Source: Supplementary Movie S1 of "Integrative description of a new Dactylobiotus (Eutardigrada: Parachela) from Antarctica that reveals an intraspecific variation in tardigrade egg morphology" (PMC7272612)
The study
The authors describe a Dactylobiotus tardigrade collected from lake sediment on King George Island. They use light and electron microscopy of adults and eggs, body measurements and partial gene sequences, and keep the animals in laboratory culture. Individuals were cultured at 11 °C on 1.5% agar plates with mineral water; rotifers and algae were provided as food.

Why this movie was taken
It is part of the observations on diet and behaviour in culture. It shows a live Dactylobiotus ovimutans together with a rotifer. No fluorescent marker or stain is mentioned, so colours should be read as the ordinary appearance of the specimen under the illumination used. There is one panel: a round lit field on a black surround, with only part of the large animal in view. The microscope used for the movie, frame interval, playback speed and scale are not stated, and no clock or scale bar is visible in the frames supplied. Overall brightness differs between the first and last frames.

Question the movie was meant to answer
How does the tardigrade behave towards the rotifer, and what, if anything, changes in either animal over time?

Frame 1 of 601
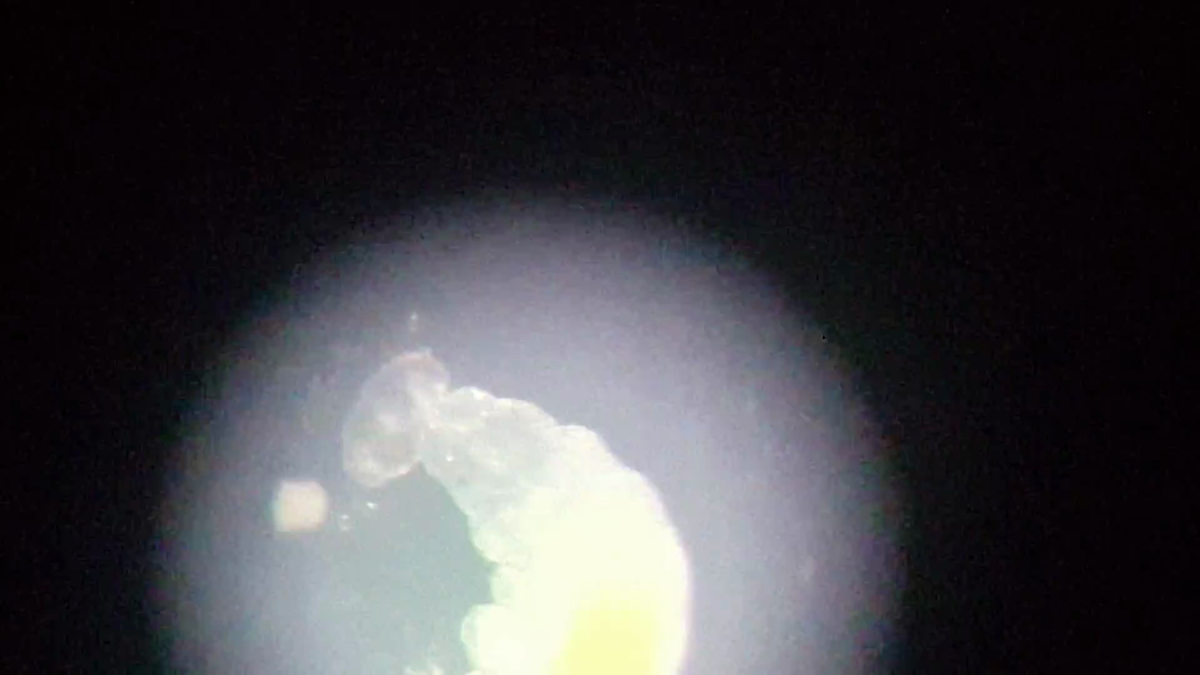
The tardigrade already has its snout against the rotifer, so the encounter began before filming. The large animal is *Dactylobiotus*, its soft, fluid-filled body bent ventrally, with stubby legs bulging along the inner side of the curve. Its dense trunk probably holds the midgut, and the yellow mass deeper in is probably gut content such as ingested algae, though overexposure hides detail there. The rotifer is the much smaller translucent sac pressed across the front of the head, still rounded, with mottled organs inside and a browner patch toward one end.

In tardigrades of this kind, two sharp stylets beside the mouth tube puncture food, and a muscular pharynx then expands and contracts to suck the contents toward the midgut. A rotifer is a suitable target: a thin body wall encloses fluid and soft organs under slight pressure, so a breach could let them be drawn out, or the whole body might be swallowed if the mouth opens widely enough.

The movie therefore tests whether this contact is predation. Loss of rotifer volume, or passage of its tissue into the head, would support feeding; separation with the rotifer intact would argue for mere probing. Neither stylets nor a puncture is resolved here, so contact is certain but feeding is only likely.

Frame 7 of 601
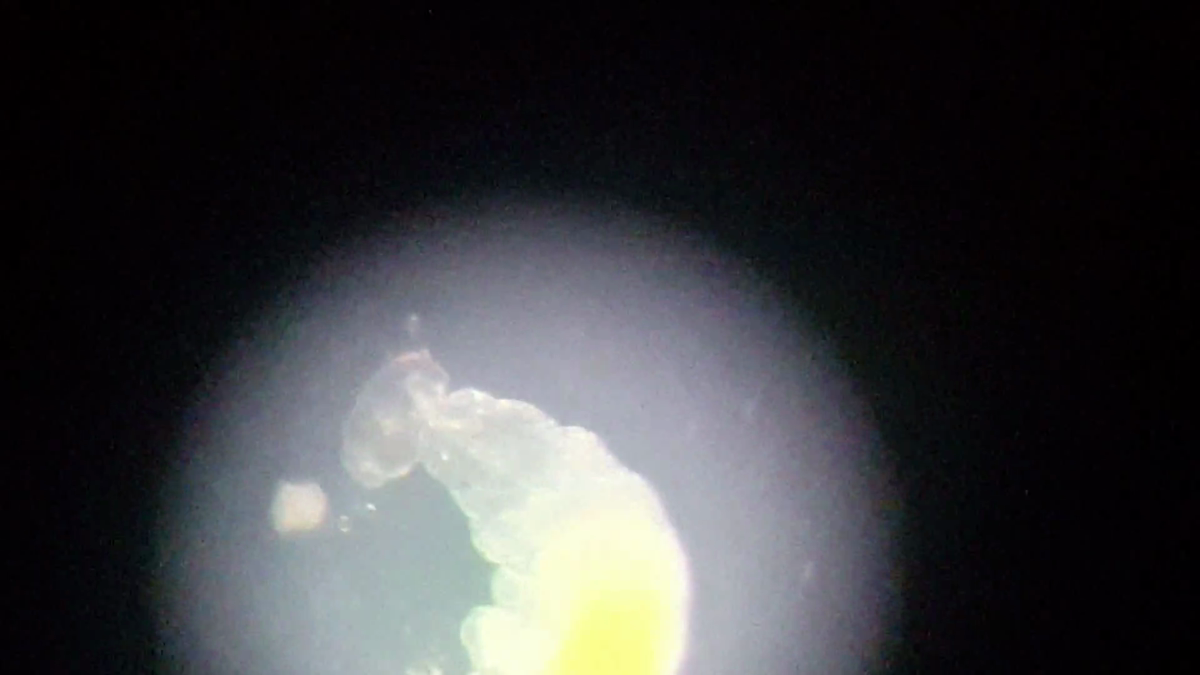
The tardigrade keeps its hold on the rotifer, and neither animal visibly changes over these few frames. The snout stays against the same part of the rotifer's flank, and the rotifer keeps its rounded outline and mottled organs, so it has not measurably lost volume, been drawn into the mouth or pulled free. The tardigrade's trunk and visible legs also hold their positions, so it is neither walking nor hauling on its catch.

This stillness fits a tardigrade anchored while its mouthparts work inside the head, but it fits quiet probing equally well, and the interval is probably too short to separate them. The pigmented mass in the trunk looks larger and richer only because the image is less overexposed; it is not evidence that food has moved along the midgut. Its clearer colour is compatible with algal gut content, but does not establish it.

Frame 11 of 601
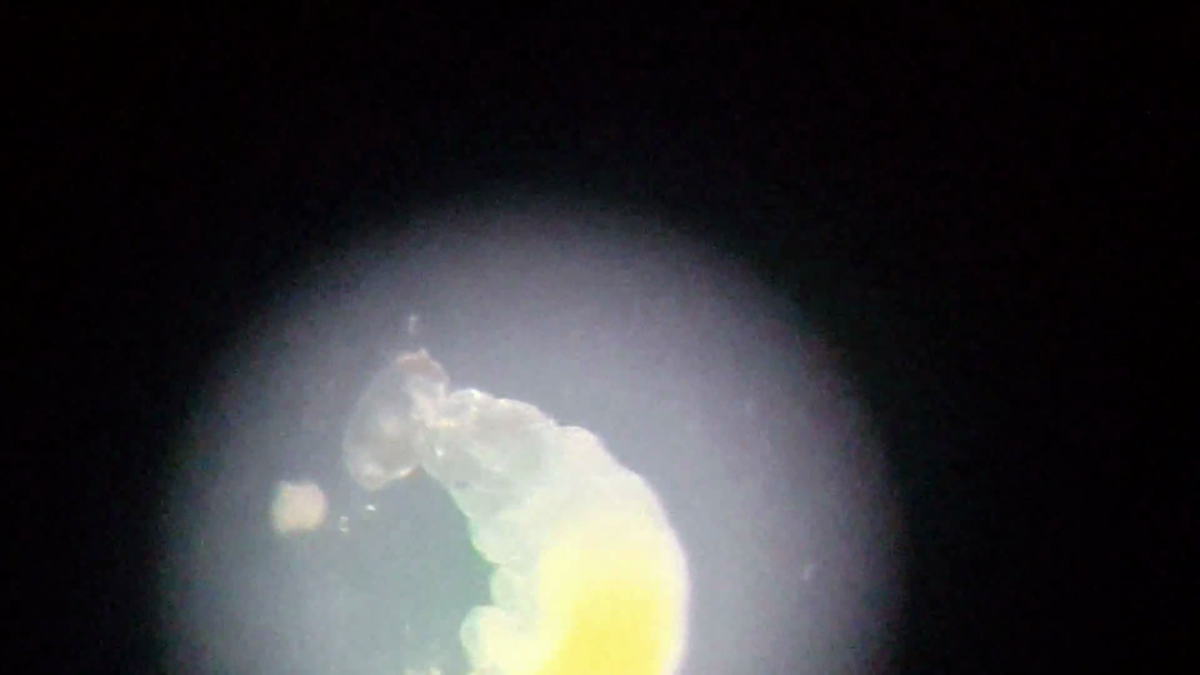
The tardigrade still holds its snout against the rotifer's flank, and neither animal visibly changes. The rotifer keeps its full, rounded outline and the browner patch at one end, so it shows no net loss of body contents. The tardigrade's body curve and visible legs also stay put, so it is neither pulling back nor repositioning its catch.

A small dark speck within the front part of the tardigrade, a little behind the contact, keeps its place too. It may be one of the pigmented eye spots many tardigrades carry, though a particle is possible. Its steadiness suggests that the head is not rocking or thrusting against the rotifer.

Any stylet or pharynx work would therefore have to be too small or too deep to show here. The gut mass differs only with the exposure, so there is still no evidence that food is moving, and feeding remains likely but undemonstrated.

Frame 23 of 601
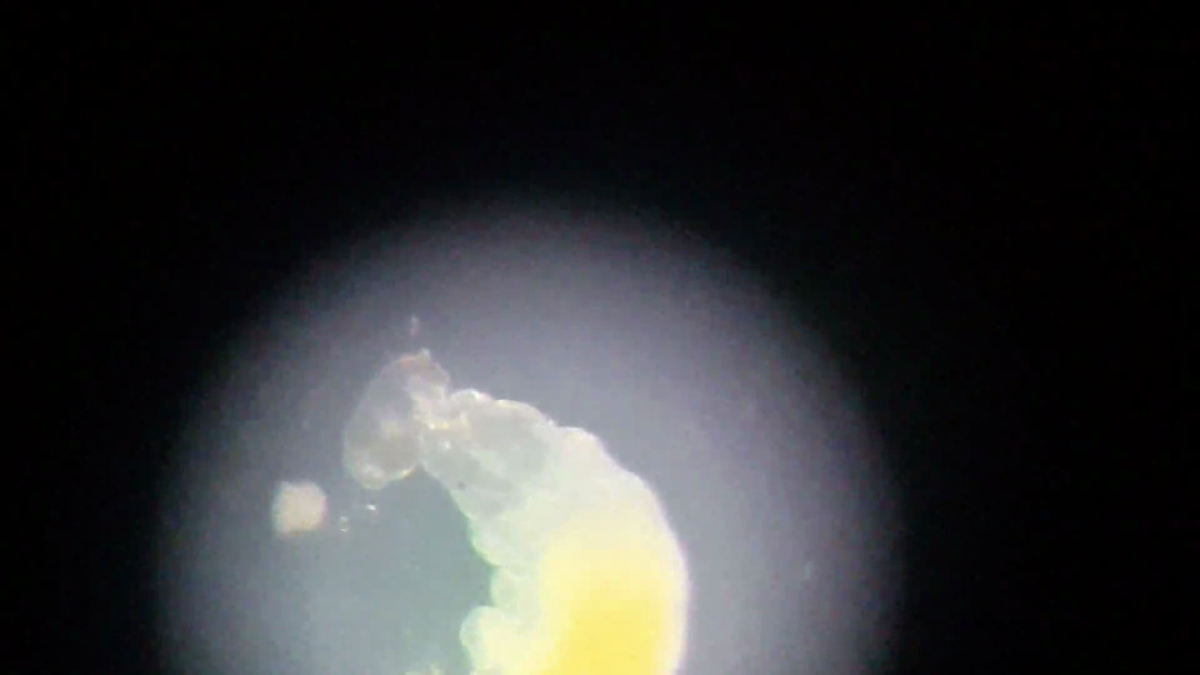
The tardigrade keeps its snout on the rotifer's flank, and neither animal shows a clear change. The rotifer's outline and browner end stay as they were, so any fluid loss is still too slow or too small to see.

The rotifer's own passivity is worth noting. It does not visibly bend, stretch or twist against the hold, and no beating ciliary crown can be made out. Rotifers often respond to disturbance by contracting the body and withdrawing the crown, so this one may be clamped in a defensive posture, or it may already be injured or dead. Its smooth, full shape cannot separate these, and a small puncture could be sealed by the snout itself.

Small bright spots at the head end vary slightly in brightness, but no more than neighbouring frames flicker, so they are not evidence of working stylets or a pumping pharynx.

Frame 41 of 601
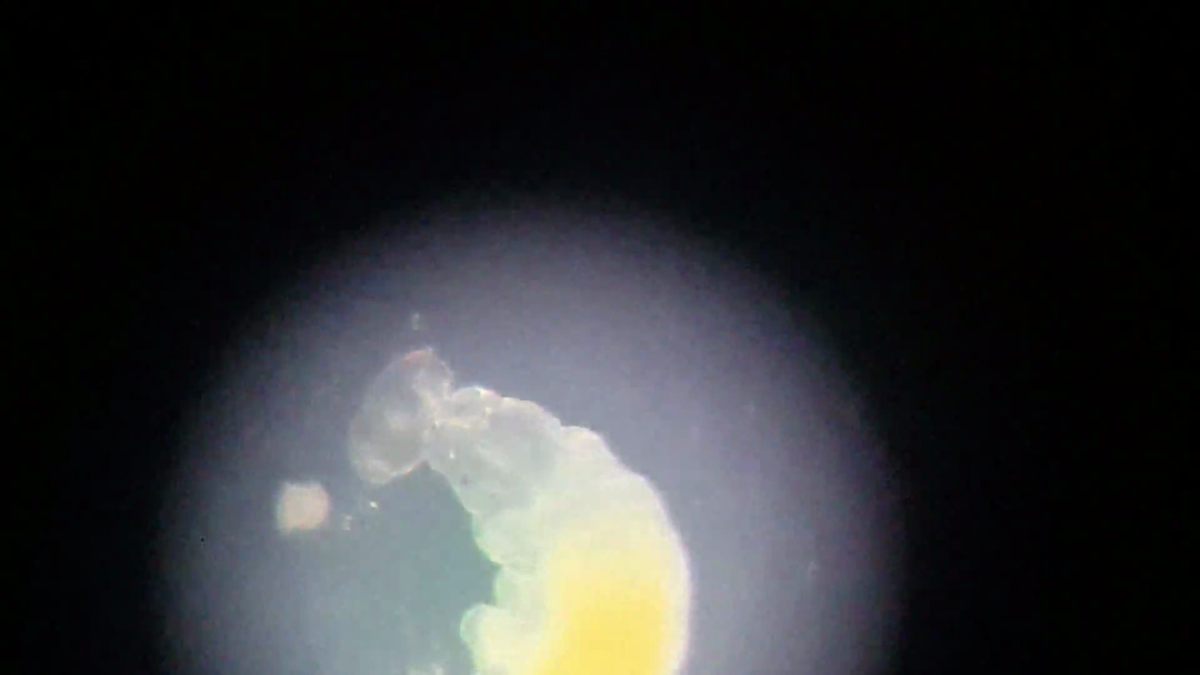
The tardigrade keeps its snout on the rotifer's flank, and its head begins to creep toward its dorsal side late in the interval. The refractile points behind the contact, the dark speck, the head contour and the rotifer all rise slightly together, while the large particle, the trunk's dorsal wall and debris far from the animals show no such rise. The shift is only a few percent of the head's depth, but it builds steadily, so it is probably the first shortening of dorsal muscle at the front of the body. It is a movement of the whole head and does not repeat, so it gives no evidence of a pumping pharynx.

The rotifer's far end rises about as much as the head, as expected if the mouth is lifting it. Specks beside the rotifer move a little too and are probably stirred by it. The rotifer stays rounded, with no collapse or tissue crossing into the snout, and shows no clear escape movement. Feeding remains likely but not shown.

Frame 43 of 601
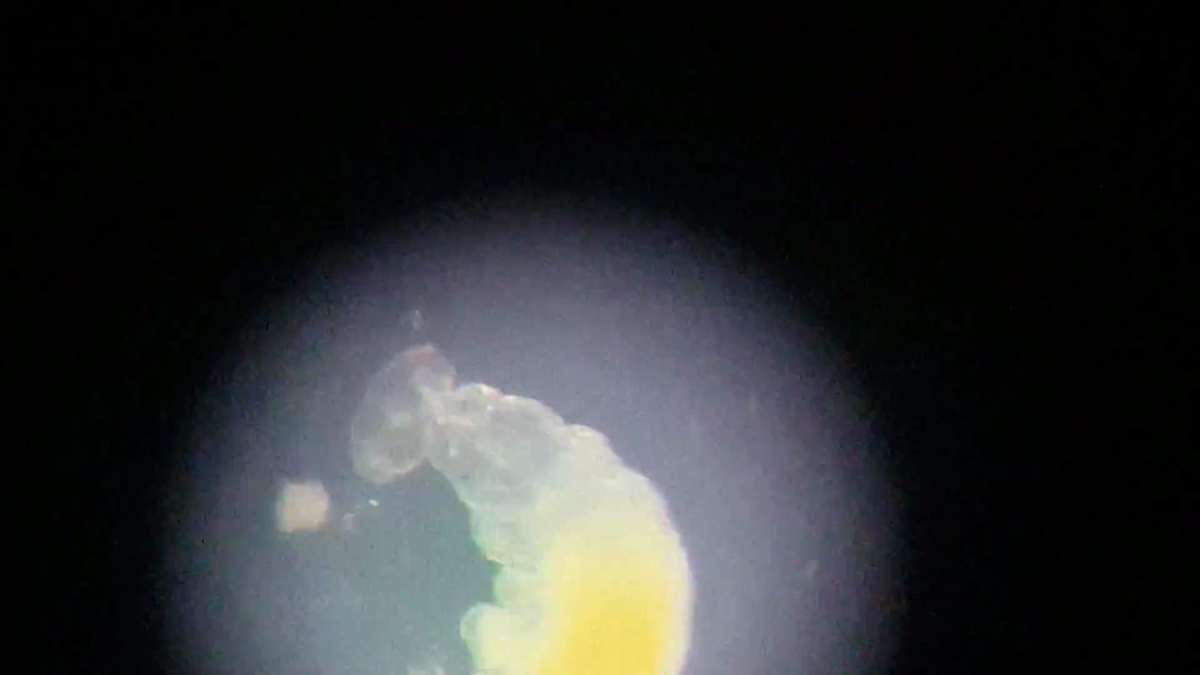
The tardigrade keeps its grip while its head rises slightly further toward its dorsal side, continuing the slow lift of the last note. The head contour, the dark speck and the rotifer move together by a small amount, while the large particle and debris far from the animals hold their places. The movement is therefore the animal's own and still gentle. The bulge of the first leg may be starting to shift forward too. The refractile points keep their spacing as they travel, so no separate stroke of the stylets or pharynx is seen; a slow or deep one could be missed in so short an interval.

The rotifer remains a full, rounded sac and is lifted with the head, without stretching or struggling. The softer detail at one end goes with the dimmer, smoother image, so it is not evidence of tissue loss. Being carried, even this little, suggests that the rotifer is attached to the mouth region and not merely touched by it.

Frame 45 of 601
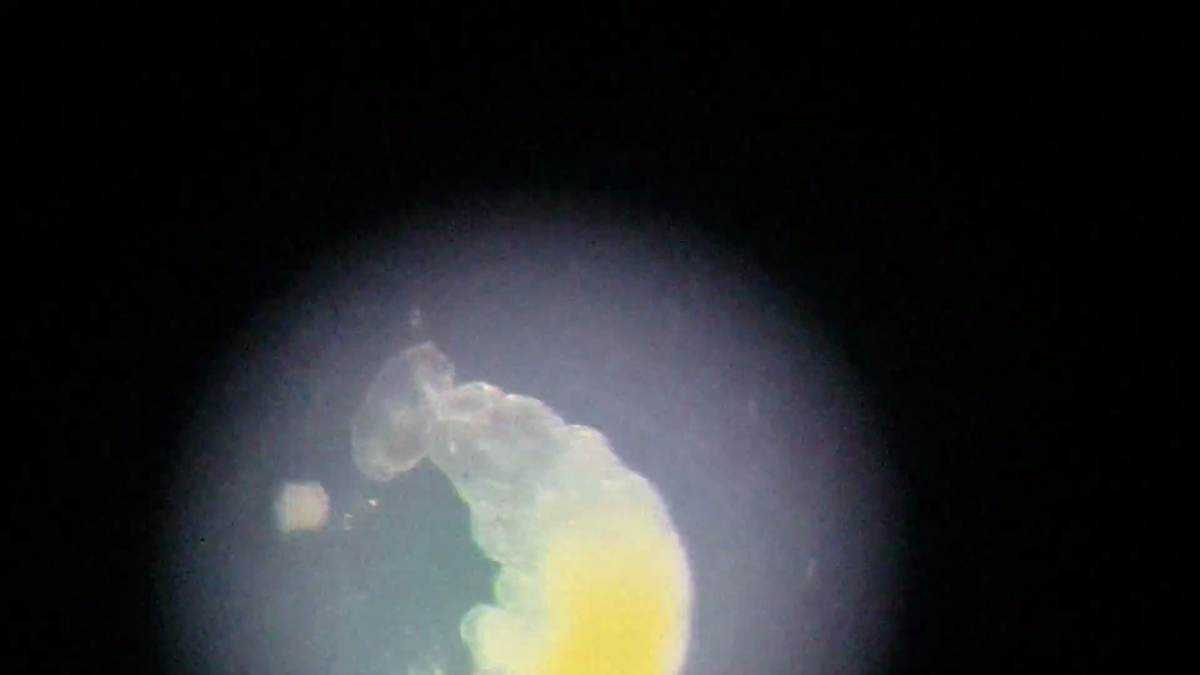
The tardigrade continues to lift its head toward its dorsal side, taking the rotifer with it. The head, its dark speck and the rotifer rise together while the large particle and debris far from the animals do not, so this is a flex of the front of the body and not drift of the field. Loose specks next to the rotifer rise too, probably stirred by it. One refractile point in the head fades, but the structures around it keep their arrangement, so this is probably flicker or a slight focus change and does not show a stylet or pharynx stroke.

The tardigrade meets its catch only through a narrow zone at the snout, while most of the rotifer's flank stays free. If it is feeding, this fits a local puncture and suction better than swallowing the animal whole, at least at this stage. The rotifer is still rounded and has not visibly emptied, so neither puncture nor suction has been shown.

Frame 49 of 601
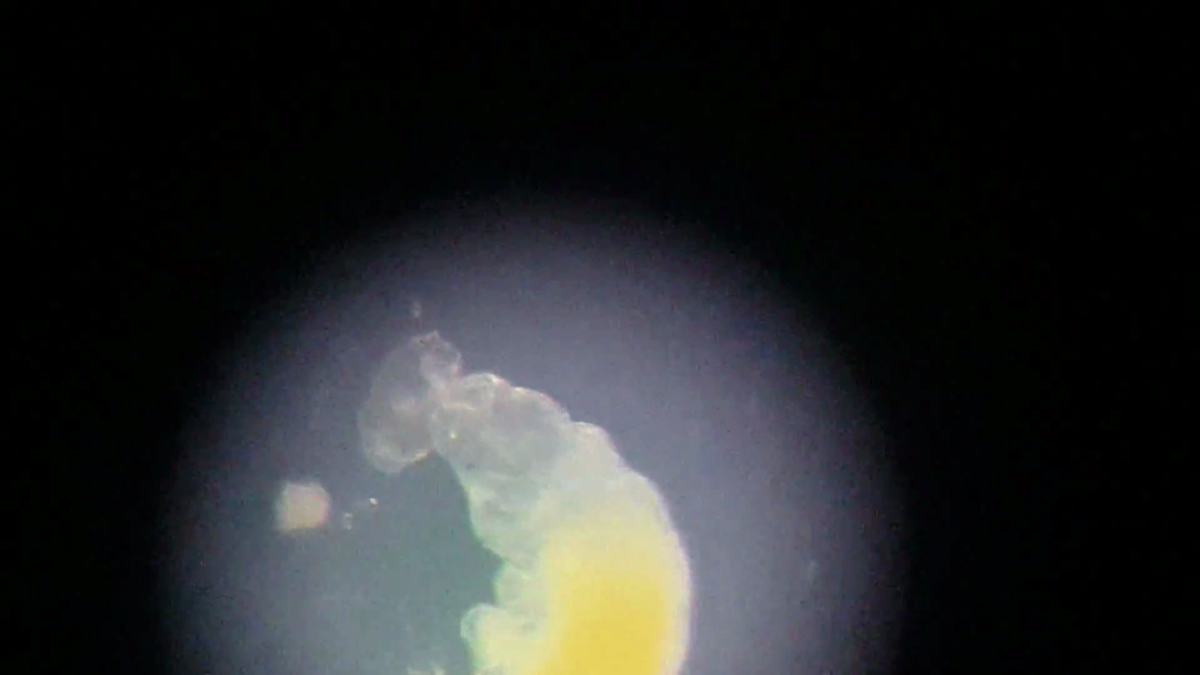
The tardigrade now lifts its head more quickly toward its dorsal side, carrying the rotifer along. Head, dark speck and rotifer shift together in steps, while the large particle beside them and the tardigrade's more posterior leg hold still, so this is not field drift. The front of the body is flexing on an anchored rear trunk. Tardigrades bend by contracting muscle strands against a fluid-filled cavity, so dorsal muscles probably shortened here. The bulge of the first leg shifts forward at the same time, as if the leg were starting to reach.

Because the rotifer follows without slipping, the mouth region must be gripping or stuck to it, which weakens the idea of loose probing. Its outline also looks more folded, with a more distinct lobe beside the snout. Traction, a turn of its body, its own contraction or early fluid loss could each explain that, and dimmer light softens its edge. The rotifer is not clearly smaller, and no material is seen entering the head, so a firm hold is supported but feeding is not yet shown.

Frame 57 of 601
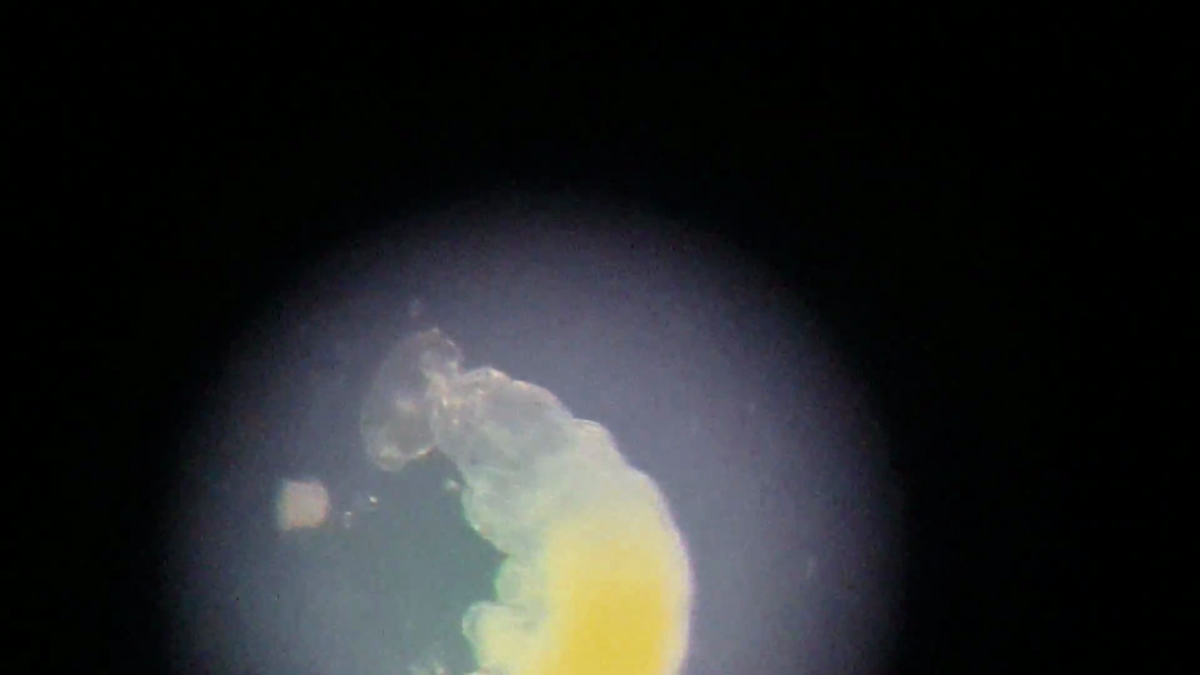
The tardigrade keeps its grip while the front of its body makes a small further dorsal flex or roll, which probably brings a first leg into view. A small bright tip emerges from the ventral margin just behind the head, faint at first and then distinct, where the first leg pair should lie. It is probably the claw-bearing end of a leg, extended or turned into profile, though a clinging particle is possible. It does not touch the rotifer, so there is no sign that the legs help hold the catch.

The refractile points behind the snout now form a clearer row, and the head's dark speck has shifted slightly dorsally. A roll that exposes parts of the buccal apparatus would explain both; no repeated stroke marks pumping.

The rotifer follows the head and keeps the lobe beside the snout, so that fold was not momentary flicker. It shows no clear further shrinkage or escape movement. Firm attachment gains support, but suction remains unproven.

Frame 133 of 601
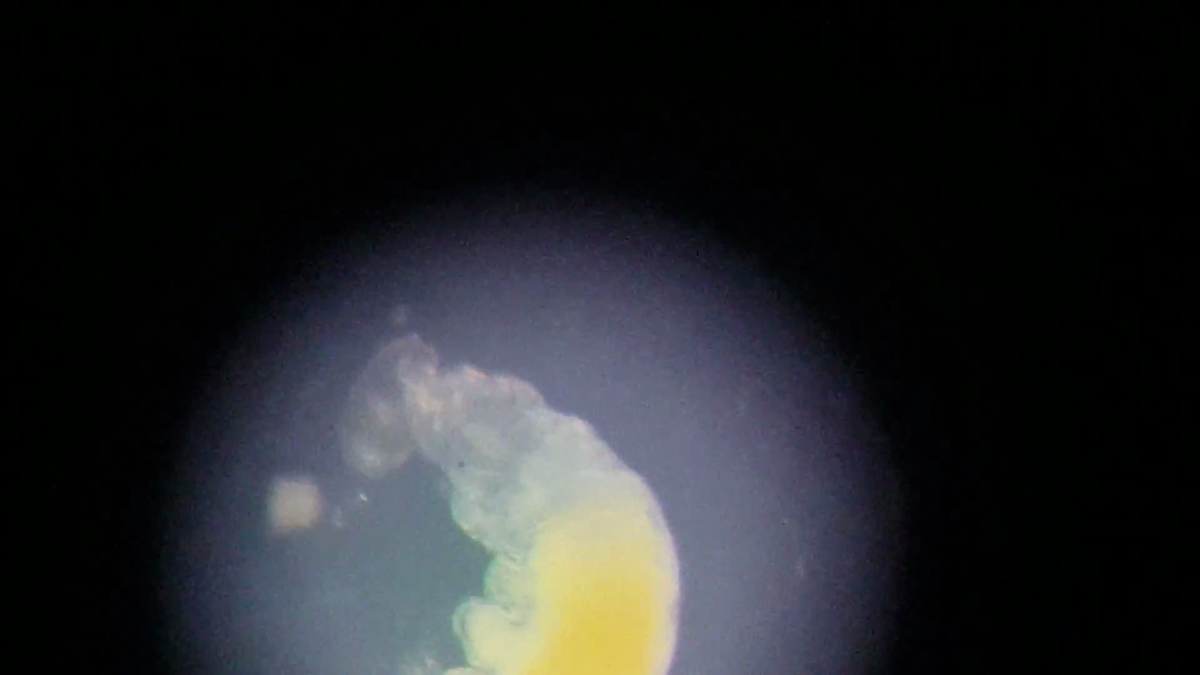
The tardigrade keeps one first leg planted while its head eases back toward the ventral side and slightly forward, partly undoing the earlier dorsal flex. The small bright tip behind the head stays fixed relative to the large particle while head and rotifer move past it. A structure joined to the animal that holds its place on the substrate while the body moves is most simply a clawed foot in its stance phase; in walking tardigrades the first three leg pairs step and stand in this way (PMC11410187). The tip fades only at the end, when the front of the animal goes out of focus, so it shows no retraction. It stays clear of the rotifer.

The head's easing is slow at first and larger near the end, when the front trunk follows. The rotifer goes with the head, so the grip now survives bending both ways.

Inside the head, the refractile points later line up as short streaks running back from the snout. These may be the rigid buccal tube or stylets coming into profile. No repeated stroke is resolved, so pumping remains unproven.

The rotifer keeps its folded outline and approximate size, with no clear escape effort. Its fainter final look comes with the focal shift that sharpens the tardigrade's dark speck, so it does not show emptying.

